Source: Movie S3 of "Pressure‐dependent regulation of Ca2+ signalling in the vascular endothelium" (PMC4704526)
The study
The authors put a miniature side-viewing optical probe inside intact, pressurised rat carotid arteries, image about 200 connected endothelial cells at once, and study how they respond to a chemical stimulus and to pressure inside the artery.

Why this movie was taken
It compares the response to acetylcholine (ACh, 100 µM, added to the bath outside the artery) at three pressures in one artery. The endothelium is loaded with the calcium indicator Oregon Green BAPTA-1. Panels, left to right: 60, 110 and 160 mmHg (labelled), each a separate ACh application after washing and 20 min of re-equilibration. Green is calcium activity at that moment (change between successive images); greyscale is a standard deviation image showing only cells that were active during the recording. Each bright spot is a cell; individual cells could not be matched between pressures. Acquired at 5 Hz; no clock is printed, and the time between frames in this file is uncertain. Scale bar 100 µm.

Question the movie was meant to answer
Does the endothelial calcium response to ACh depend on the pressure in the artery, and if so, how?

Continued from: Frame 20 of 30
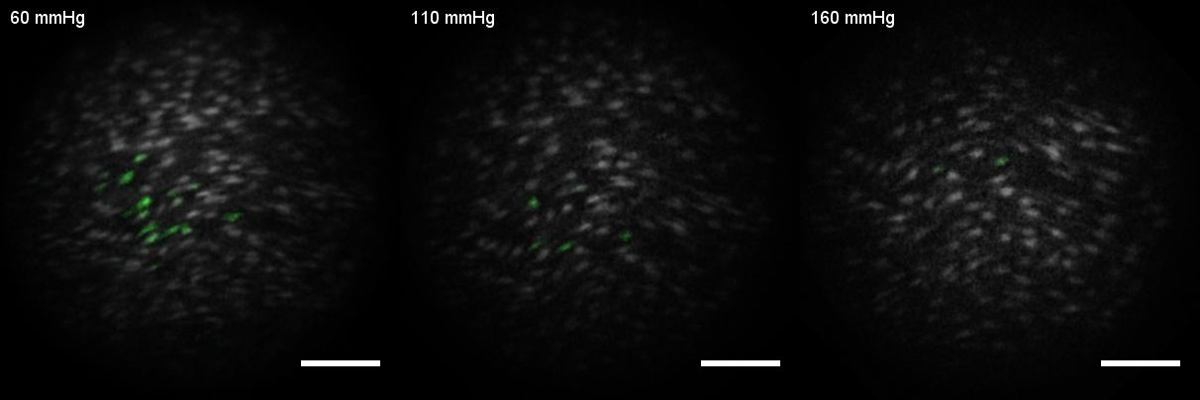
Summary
ACh drives a calcium rise in each endothelial cell, probably by IP3-mediated release from the endoplasmic reticulum with some calcium entry. In arteries generally, this leads to relaxation of the surrounding muscle. Times are frame numbers, because the three applications may not be aligned. If frames are the 5 Hz images, as the similar width of single-cell signals in a companion movie with a clock suggests, the main response lasts only a few seconds.

The sheet was near rest at frame 1. By frame 4 a cluster had started at 60 mmHg, a smaller one at 110 and essentially one cell at 160. By frames 6–7 separate patches had ignited with quiet cells between them and no single front. The summed signal peaked at frame 11 at 60 mmHg, 10 at 110 and 9 at 160, while early responders were already slowing. Cells that began early stopped early, with a nearly constant duration of four to five frames at every pressure; averaging of successive images probably sets much of that width. By frame 14 activity at 60 and 110 was mainly in or beside a late flank, and at 160 only a handful of weak cells remained. By frame 20 about a dozen, four and two cells were still rising, and by frame 27 almost none. Silent cells may have kept raised calcium, since the signal reports change only: in the companion raw recording at 60 mmHg, about two-thirds of the rise remains some 30 s later.

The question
The movie answers partly: the response weakens as pressure rises. The peak summed signal at 110 mmHg is about 40% of that at 60, and at 160 about a quarter. Each cell's rise is weaker but about as long, so high pressure does not merely slow it, and many cells still respond at 160. A smaller number of responders is unproven, because distension changes how many cells are in view and weak rises go undetected. One artery, unmatched cells, no calcium traces and possible differences in dye signal, display scaling or desensitisation with repeated ACh prevent a firm conclusion. Scaling matters: the grey variation image is no dimmer at 160 than at 60, so panels may not share one display scale. Other work from the same preparation also finds ACh-evoked calcium signals suppressed by pressure across several young rats [PMC5345132]. The mechanism is not shown; that paper proposes that flattening confines calcium around IP3 receptors and so reduces release.

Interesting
1. A flank on the same side of the field lags at 60 and 110 mmHg (frames 7 and 14), suggesting a lasting regional difference in ACh delivery or sensitivity. I am fairly sure of the pattern, but not that these are the same cells, nor of the cause. In this artery, sensitive cells cluster where M3 receptors are denser [PMC4836367]. Applying ACh through the lumen, or uncaging IP3 uniformly, would separate the two.

2. Quiet cells persist beside strongly active neighbours (frames 7–9), and neighbours stop at different times (frames 17–20), mostly because they started at different times. Coupling may be too weak to set each cell's timing in this first burst. I am moderately sure, as dim dye loading could hide responses, and the authors describe waves meeting between adjacent cells in their companion movie at 60 mmHg. Blocking gap junctions, or stimulating one cell, would test this.

3. Activation at 160 mmHg is reordered and tighter. The half of the field opposite the first clusters at 60 and 110 leads (frames 6–8) and fades first (frame 12), no large flank lags, and half the detected cells start within about one frame, against nearly three at 60. Stretch might change ACh access through the wall or which cells are most sensitive. I am unsure of the cause, because the field may have shifted. Landmarked cells, repeated pressures in random order and a fluorescent tracer crossing the wall would test it.

